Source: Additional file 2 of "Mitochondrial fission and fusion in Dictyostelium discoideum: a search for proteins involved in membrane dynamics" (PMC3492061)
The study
The authors film mitochondria in living Dictyostelium cells, wild-type and mutant, to ask whether these organelles divide or join and whether chosen proteins are involved. In this species mitochondria are numerous and mostly spherical.

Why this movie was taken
It is the example for the midA- strain, which lacks MidA, a putative methyltransferase targeted to mitochondria and required for complex I function. Cells were stained with MitoTracker Red CMXRos (red, mitochondria) and imaged live on a laser scanning confocal microscope with a 63X objective. Single panel, one focal plane (1.1 µm optical depth), no averaging, one image every 677.38 ms, so organelles can move in and out of the plane. Recordings lasted 100 s or until the dye bleached; the printed clock here runs from 00:00 to 00:39 (min:s). Scale bar 5 µm. The white circle and white box are fixed outlines added by the authors to mark two regions of interest.

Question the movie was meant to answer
How do individual mitochondria behave over time in a cell lacking MidA, and do any of them divide, join or do neither?

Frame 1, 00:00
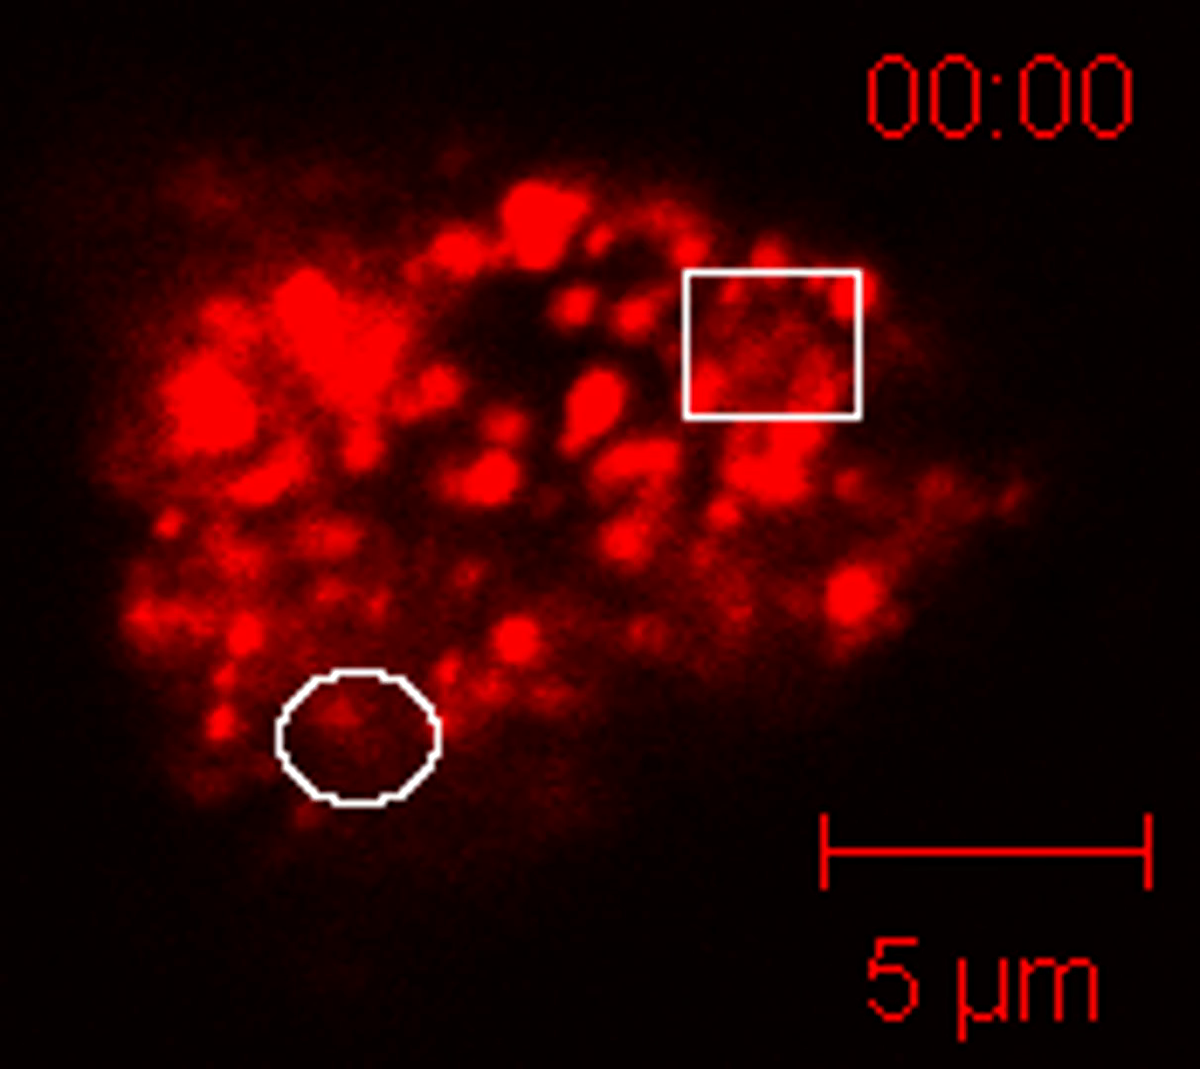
This Dictyostelium amoeba, about 14 µm across in this plane, carries its mitochondria as many separate bodies rather than a connected network. In eukaryotes generally, fusion mixes mitochondrial contents, while fission multiplies the organelles and allows them to be distributed, and the cytoskeleton moves them around. Without MidA, complex I works poorly, so fewer protons should be pumped and less ATP made. The movie asks whether mitochondria under that handicap still divide or join.

At the start the mitochondria still take up MitoTracker, whose loading depends on membrane potential, so they are at least partly energised. Other dehydrogenases feeding electrons to complexes III and IV probably sustain this, but one frame without wild type cannot show whether the potential is reduced. Most resolvable mitochondria are round to oval and roughly 0.5–1 µm wide, with a few elongated ones near the cell centre. Larger bright masses on one side of the cell are probably crowded mitochondria that the optics and saturation merge, not proven fused organelles. Mitochondria-free spaces between them may be nucleus or vacuoles.

The circle holds one faint mitochondrion and the box several dim ones, probably partly out of focus. A paired or elongated shape here could be division, joining or simple contact; only its later behaviour can decide.

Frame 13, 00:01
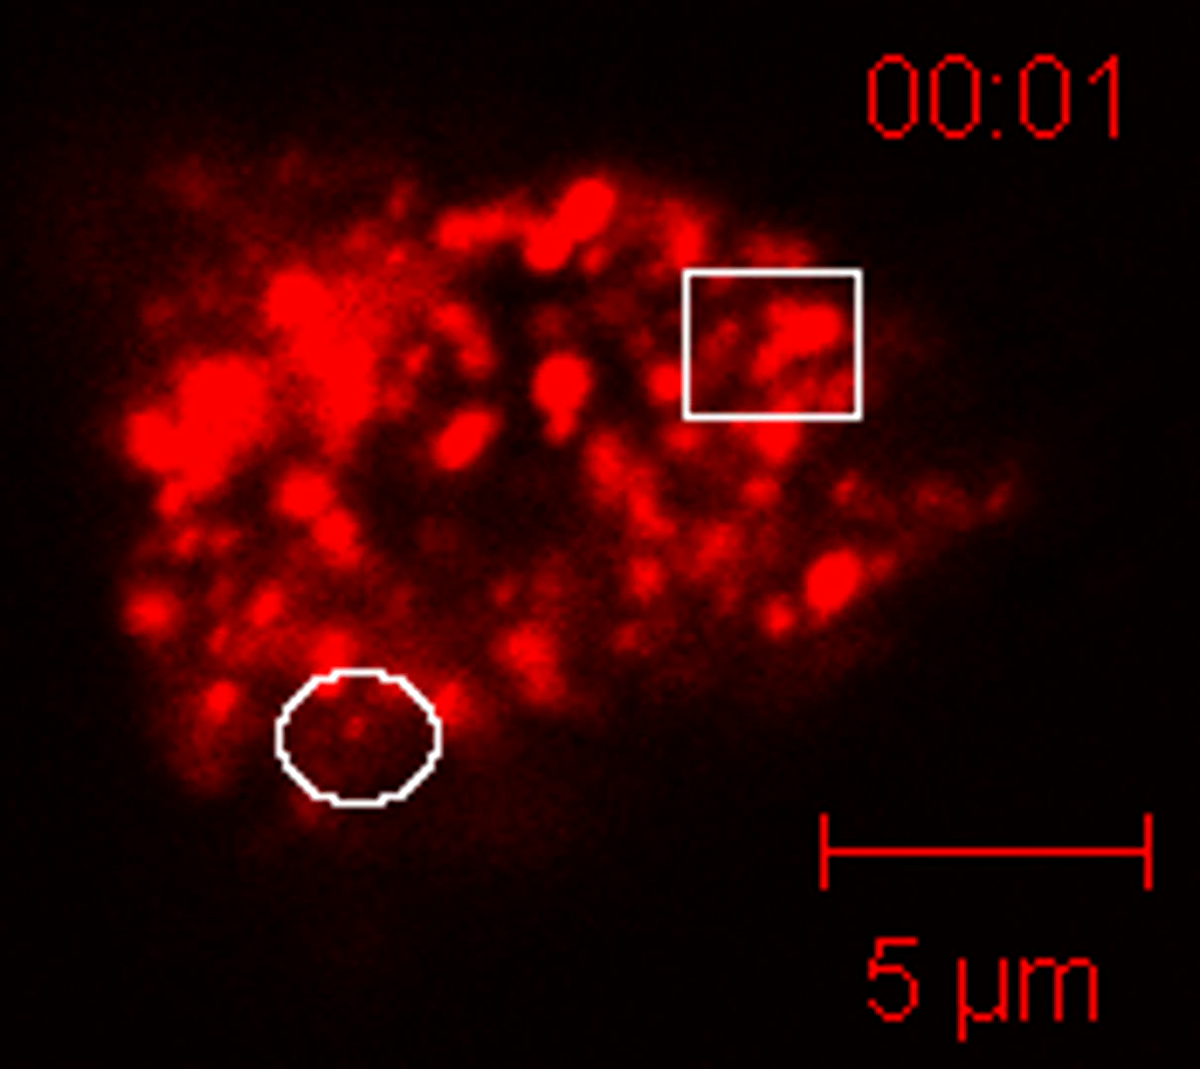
The amoeba is stirring its mitochondria quickly: within about a second several shift by roughly half a micrometre, in different directions, while the cell's pointed end stays put. This is internal movement rather than drift of the whole cell, probably from motors on microtubules plus cytoplasmic flow, and it shows that the MidA-deficient cell can still power transport.

Most of the apparent remodelling fits movement through the thin focal plane. Two small mitochondria near the upper edge fade stepwise without joining anything visible, so they probably left focus. The large mass beside them now resolves into two touching lobes, either two mitochondria or one constricted one. The central mitochondrion's tapered end has become a small knob, a possible division site or just rotation or an underlying neighbour. Nearby, a close pair gives way to one tilted oval, but overlap or defocus explains that as readily as fusion.

In the box, a bright mitochondrion has moved in, probably from the adjacent corner; the circle holds only a faint speck. Neither division nor joining is established.

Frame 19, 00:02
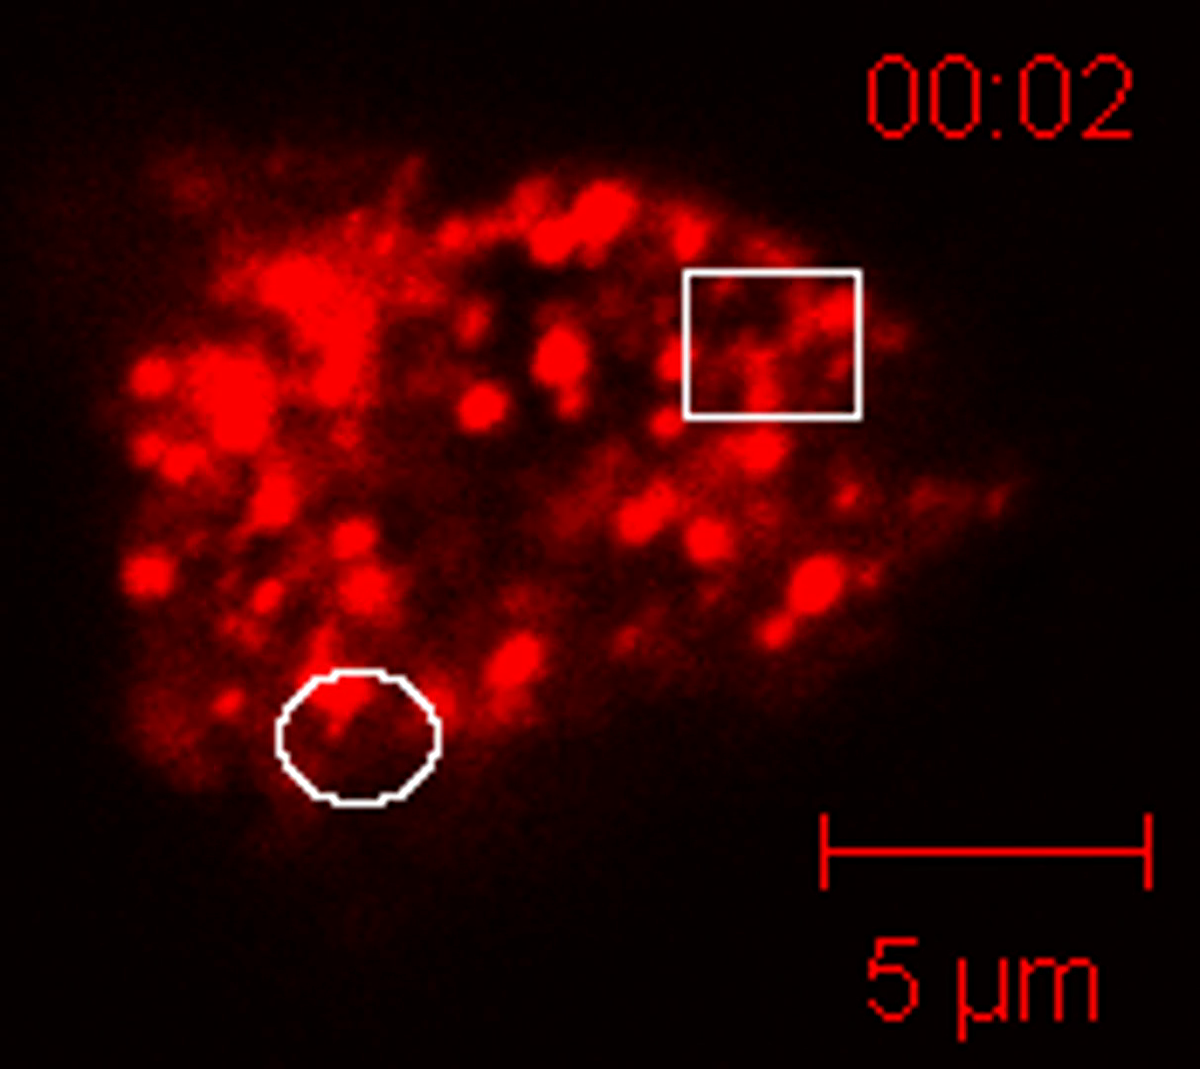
The crowded mitochondria at the blunt side of the amoeba are spreading apart: one broad mass becomes a large body with several small, round mitochondria around it. So many simultaneous divisions within about a second are improbable, so this supports the earlier reading that the mass was mostly separate mitochondria merged by the optics.

The central mitochondrion keeps its small knob while both shift about 0.4 µm together. That weakens the idea of a passing overlap and favours a physically linked pair or a constricted organelle, but the knob has not separated. Its tilted oval neighbour now looks round, probably because it turned end-on. The two lobes at the upper edge also travel together, still touching. Near the pointed end, a small mitochondrion now abuts a larger one, which shows contact at most.

In the circle, a brighter mitochondrion with a short tail appears, probably from just above; the tail may be the earlier speck touching it. In the box, the bright mitochondrion has shifted outward or partly left focus. Transport continues, but no division or fusion is demonstrated.

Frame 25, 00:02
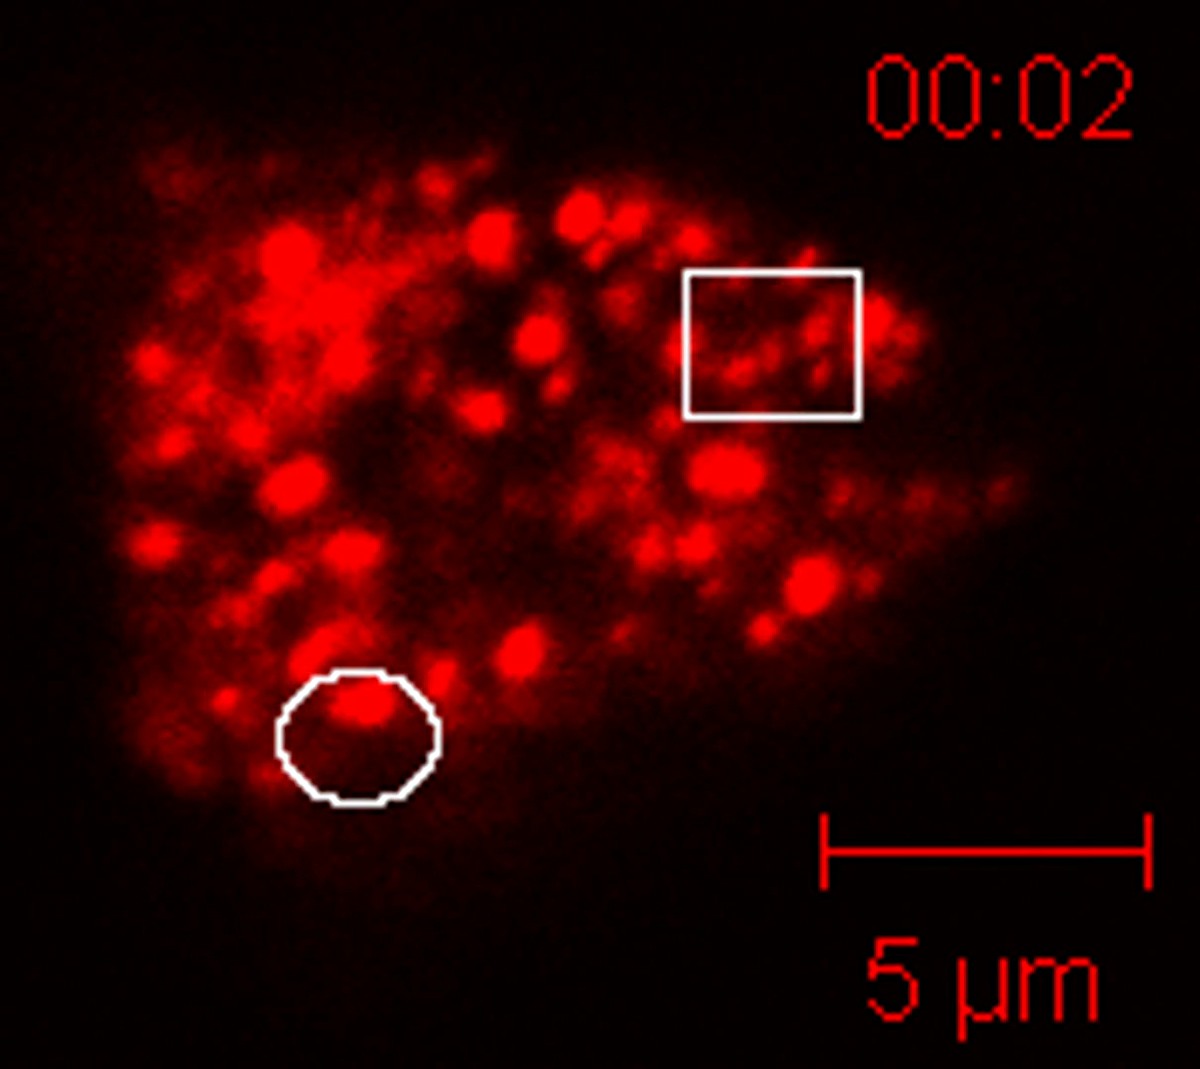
The mitochondria keep being shuffled faster than division or joining can be read, with some of them apparently moving up to about 0.5 µm in a single imaging step while others barely move. The central mitochondrion gives the best division candidate: a dim gap now separates it from its knob. Yet their centres remain about 0.8 µm apart, so this could be a thinning neck, a completed split or two touching organelles tilting apart. Near the pointed end, the small mitochondrion also shows a gap from its larger neighbour, which favours contact without fusion.

At the upper edge, the two lobes give way to several separate round bodies, but the jump is too large to assign identities. A pair on the blunt side now appears as one oval, and a large oval forms below the box; loss of focus or overlap could mimic fusion in both.

The circle's mitochondrion is now a tail-less oval, probably rotated or parted from a neighbour. The box's bright one has moved out toward the cell edge, leaving several small, dim mitochondria.

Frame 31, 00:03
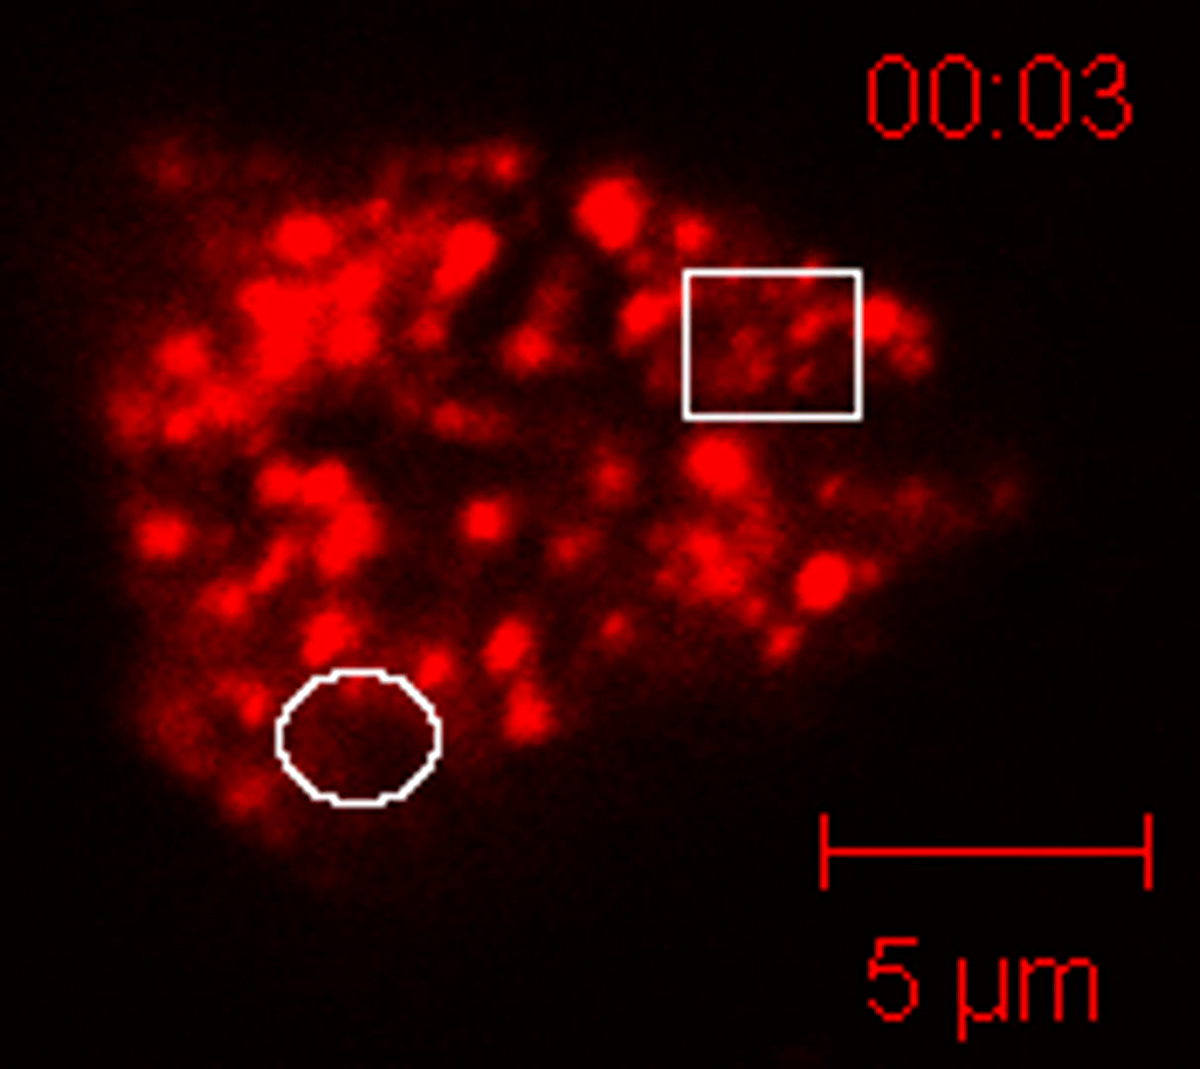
The amoeba keeps carrying mitochondria through the focal plane, and one imaging step (about 0.7 s) is enough to replace many of them. A round mitochondrion appears in the formerly empty centre with no visible parent nearby, so it probably rose or sank into focus. The circle's mitochondrion disappears without leaving visible daughters, which best fits loss of focus or displacement.

The central division candidate is now lost: its knob vanishes and its main body dims, so the fate of that pair cannot be established. On the blunt side, an oval mitochondrion gives way to two touching lobes beside another mitochondrion. If this is the pair that merged into an oval last time, the change argues against fusion, although division or a newcomer remains possible. At the upper edge, neighbouring bodies give way to one larger round mitochondrion, a joining candidate that overlap could mimic. Near the pointed end, the small mitochondrion and its larger neighbour remain separate, supporting contact without joining. The box's mitochondria stay dim and show no clear event.

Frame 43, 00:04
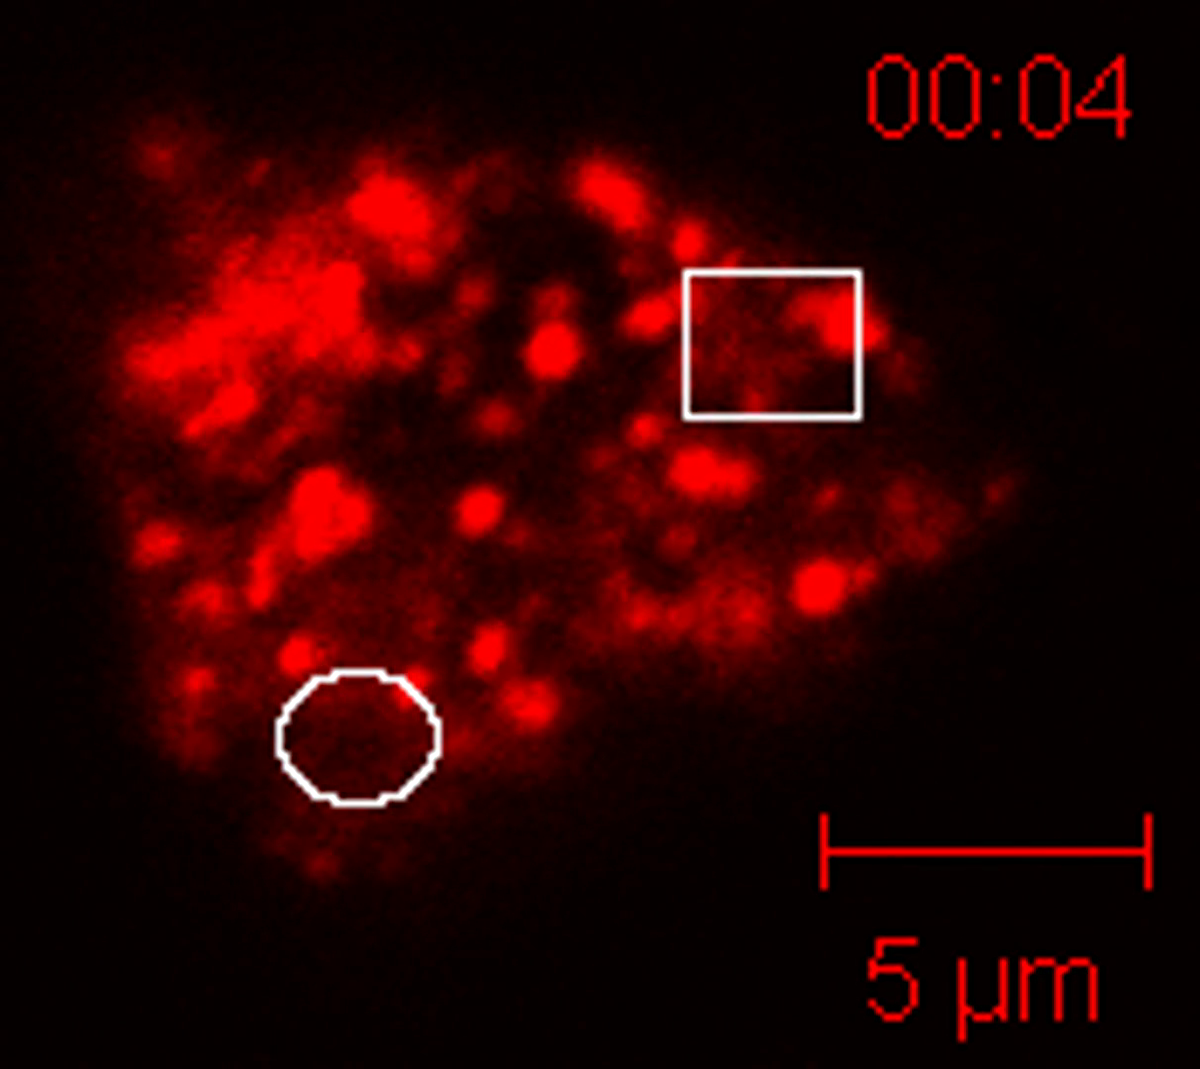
The amoeba keeps shuffling its mitochondria, but some are now held nearly still: the round one near the centre moves only about 0.2 µm while its neighbours are replaced. Such uneven motion suggests individual tethering or transport rather than uniform flow. On the blunt side the mitochondria crowd back together, so their earlier spreading was not a lasting dispersal.

Below the box, one rounded mitochondrion becomes two touching lobes within the last imaging step. This is a fresh division candidate, though a rotating pair or a newcomer fits too. On the blunt side, the two lobes and their neighbour now form one knobbly body; its lobed outline favours stacking over fusion. The upper-edge joining candidate stays single but elongates, leaving fusion open. Near the pointed end, the small mitochondrion on the inner side of the large one has disappeared without joining it visibly, probably by leaving focus; a different small one, on the side toward the tip, still touches the large one with its own outline.

In the box, the bright mitochondrion returns from the cell edge and overlaps a dimmer one. The circle stays nearly empty, with one mitochondrion reaching its rim.

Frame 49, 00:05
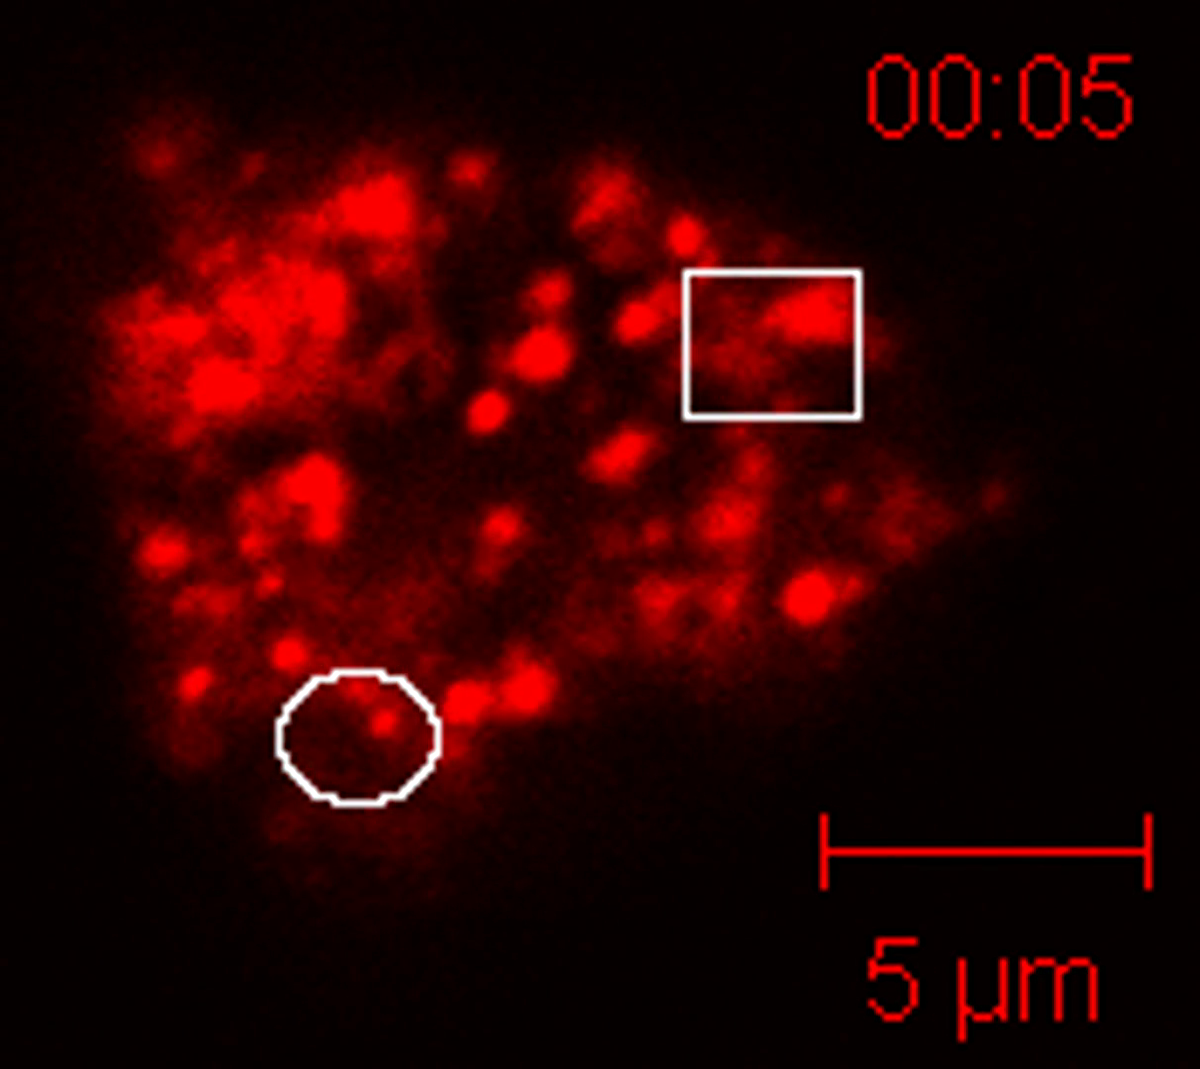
The amoeba keeps carrying mitochondria through the focal plane in a single imaging step, and again this explains more than remodelling does. Near the centre, the slow round mitochondrion shifts only about 0.2 µm, while dim neighbours above and below it brighten into separate round bodies. They probably came into focus rather than budding from it, since both were already faintly visible.

The division candidate below the box is lost: a single oval and a blurred body now lie nearby, and neither can be matched securely to the two lobes. The upper-edge joining candidate dims and turns patchy, probably leaving focus. Beside the circle, two mitochondria come together side by side but keep separate outlines, so this is contact only. Near the pointed end, the small mitochondrion and its larger neighbour shift together without joining, perhaps tethered.

In the box, the bright mitochondrion moves inward and shares one elongated outline with the dimmer one, by overlap or possibly fusion. The mitochondrion at the circle's rim has probably moved inside.

